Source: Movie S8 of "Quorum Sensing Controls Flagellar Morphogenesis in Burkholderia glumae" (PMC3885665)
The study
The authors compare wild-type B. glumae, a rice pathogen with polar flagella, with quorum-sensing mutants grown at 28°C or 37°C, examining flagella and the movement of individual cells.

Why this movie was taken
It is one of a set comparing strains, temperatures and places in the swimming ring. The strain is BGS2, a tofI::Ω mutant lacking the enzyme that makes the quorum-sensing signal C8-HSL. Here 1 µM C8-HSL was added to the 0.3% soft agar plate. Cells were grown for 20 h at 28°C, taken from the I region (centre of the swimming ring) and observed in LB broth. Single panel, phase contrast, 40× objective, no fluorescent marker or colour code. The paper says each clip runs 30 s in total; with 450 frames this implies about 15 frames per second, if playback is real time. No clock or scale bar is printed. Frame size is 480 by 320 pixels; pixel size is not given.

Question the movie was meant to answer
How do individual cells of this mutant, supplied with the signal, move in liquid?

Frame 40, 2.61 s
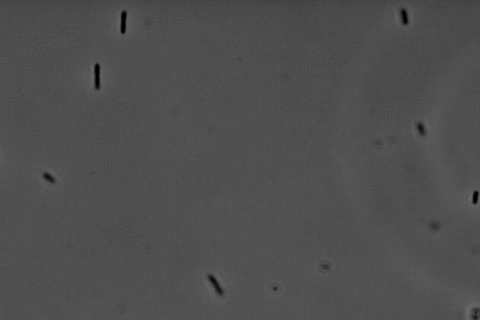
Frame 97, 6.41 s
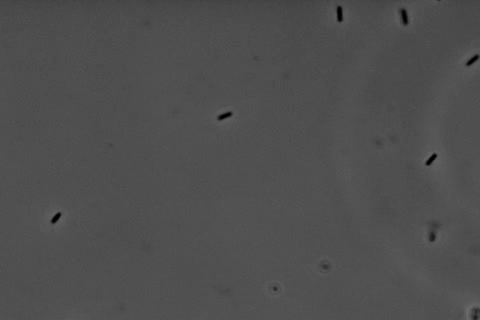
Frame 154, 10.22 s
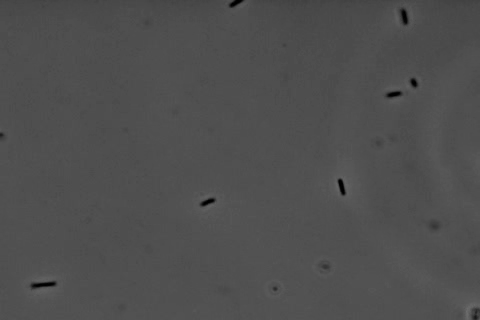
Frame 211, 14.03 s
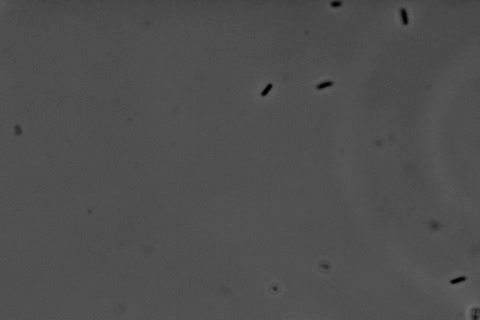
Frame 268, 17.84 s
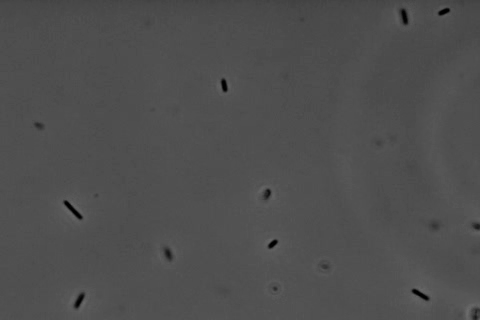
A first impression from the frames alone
Many reversals switch a cell between a slow and a fast gear, and the slow leg often comes first. The notes record speed ratios of roughly two to four across single reversals in one cell. The mid-field rod goes from fast to slow to fast, so the difference belongs to the swimming mode and not to the individual. In the right-edge cell, the 14.8 s rod, the longer swimmer and the small lower rod, the slow leg comes before the fast one. Reversing the rotation of a single rigid flagellum in bulk liquid should give nearly equal speeds (established hydrodynamics). A second flagellar arrangement, such as filaments wrapped around the body as in Pseudomonas putida, is therefore a candidate (inference). Nearness to glass, unequal numbers of active motors, or movement in depth could also contribute. Some reversals, such as the one at the top edge near 28.7 s, are much closer to symmetric.

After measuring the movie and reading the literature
Rice bacterium often changes speed when reversing direction
In two of six movies examined, rice-pathogen cells that reverse often swim at least twice as fast one way as the other (6 of 11 reversals in this movie, 26 of 33 in its 37°C counterpart), but why is untested.

Two tests that the mechanism needs cannot be run on these movies: flagella are invisible, and height above the glass is unknown. What follows establishes a movement, not its cause.

Many reversing B. glumae cells here change speed. Signing each cell's velocity along its body axis recovers the reader's cases: the right-edge cell goes from 2.9 to 6.4 px/frame, the mid-field rod 5.3 to 1.7 to 6.4, the right-edge rod 2.5 to 7.2 and back to about 1. The longer swimmer speeds up from 2-4 to 8 once a tracking swap is undone. The small lower rod does too, but leaves focus.

Of 11 clean reversals in 8 cells, 6 are at least 2-fold; the median is 2.16 against 1.21 for uninterrupted swimming split in two. Projected length and darkness do not change, so tilt is not the general cause. A dropped frame at every 24th frame was corrected.

It repeats clearly in one of five other movies. In S9 (same strain with signal, 37°C), 26 of 33 reversals are at least 2-fold, median 2.77 against 1.11. Fast and slow alternate in 11 of 11 consecutive pairs there, but in 1 of 3 here, the exceptions coming from one long cell. S7 shows it in 1 of 8. Wild-type S2 gave no clean reversal. Wild-type S1 contains one unequal reversal confirmed by eye, but dropped frames and crossings make it uncountable. S5 is too crowded.

Parts of the claim fail. Slow-first is 9 of 11 here but 16 of 33 in S9. Two speed clusters are favoured in S9, not here.

The leading reading of the slow leg is a wrapped or folded bundle, at about 45%. In P. putida only wrapped swimming is slow, and not every reversal changes speed. Some relatives of B. glumae wrap on reversal, but B. anthina does not. Source TEM shows polar tufts in supplemented cells. Against it, wobble does not differ between legs, and the S9 ratio varies with field position, which a wall or tilt effect could give, although circling handedness is not consistently opposite. A weak pulling tuft also remains possible.

The source paper reports restored 'normal swimming' and draws untimed two-second paths; I found no mention of reversals or speeds there, nor a B. glumae report elsewhere. It is a new case of a known kind. The deciding test is labelled flagella filmed at known height, at both temperatures.

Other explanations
1. Wall effect on one unwrapped bundle (established knowledge for Vibrio, not opened), about 22%. For: field-position dependence of the S9 ratio (rho -0.41, p=0.018, one of two correlations tested), height unknown. Against: it predicts opposite circling handedness for the two directions, but axis rotation is opposite in only 5 of 11 (S8), 5 of 8 (S7), 19 of 33 (S9).
2. Unequal motor output, or a disordered or partial pulling tuft, about 23%. Not excluded by anything here.
3. Flagella at both poles or residual lateral ones opposing each other, about 5%. TEM of supplemented cells shows polar tufts, but only a few example cells.
4. Depth movement or projection as general cause, about 3%. A ratio of 3 needs about 70 degrees of tilt and strong foreshortening; length ratio is 1.00-1.01. Still possible for the small lower rod, whose fast leg is out of focus.
5. Artefact, about 2%. A dropped frame every 24th frame is corrected; no duplicates or drift in S8. Tracker swaps occur at crossings. S9 has periodic duplicate frames (35), averaged over but not corrected.

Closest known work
Nearest: PMC5711944 (opened), P. putida. Same: polar tuft, sharp reversals, two speed levels, not every reversal changes speed, slow mode is wrapped. Differs: species; flagella labelled; about 1.6-fold there, 2.2 (S8) and 2.8 (S9) medians here.
PMC12820085 (opened), Caballeronia, Burkholderia and relatives. Same: some polar-flagellated relatives wrap on reversal, unwrapped one way and wrapped the other. Differs: wrapping in the added species is filmed at high viscosity or in confinement; B. anthina does not wrap; B. glumae is not named in the passages I read (its Table S1 not seen).
Abstract only: PMC9021275 (model of push, pull, wrapped), PMC9765564 (P. putida stators); PMC4457897 and PMC11898562 (B. glumae motility by other assays).
A 2018 report on Burkholderia RPE64 wrapping is recalled only; my search did not find it.
Left as new: single-cell speed asymmetry at reversal in B. glumae BGS2 plus C8-HSL, in two movies, mechanism unknown.

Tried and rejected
Rejected: a fixed slow-first order (16 of 33 in S9, 3 of 8 in S7). Rejected as general cause: projection, defocus, dropped frames. Discarded: events with axis jumps of 45 degrees or more (e.g. f299, f323, a foreshortened cell whose axis label flips); S1 f204, a probable swap. No flick signature: turn angles slow-to-fast and fast-to-slow both 151 degrees median in S9. No wobble difference between legs (p=0.28 S8, 0.25 S7, 0.98 S9), so no body-motion sign of wrapping. No dependence of ratio on cell length in S9 (rho 0.10, p=0.57), but a dependence on vertical field position (rho -0.41, p=0.018) that I cannot explain.

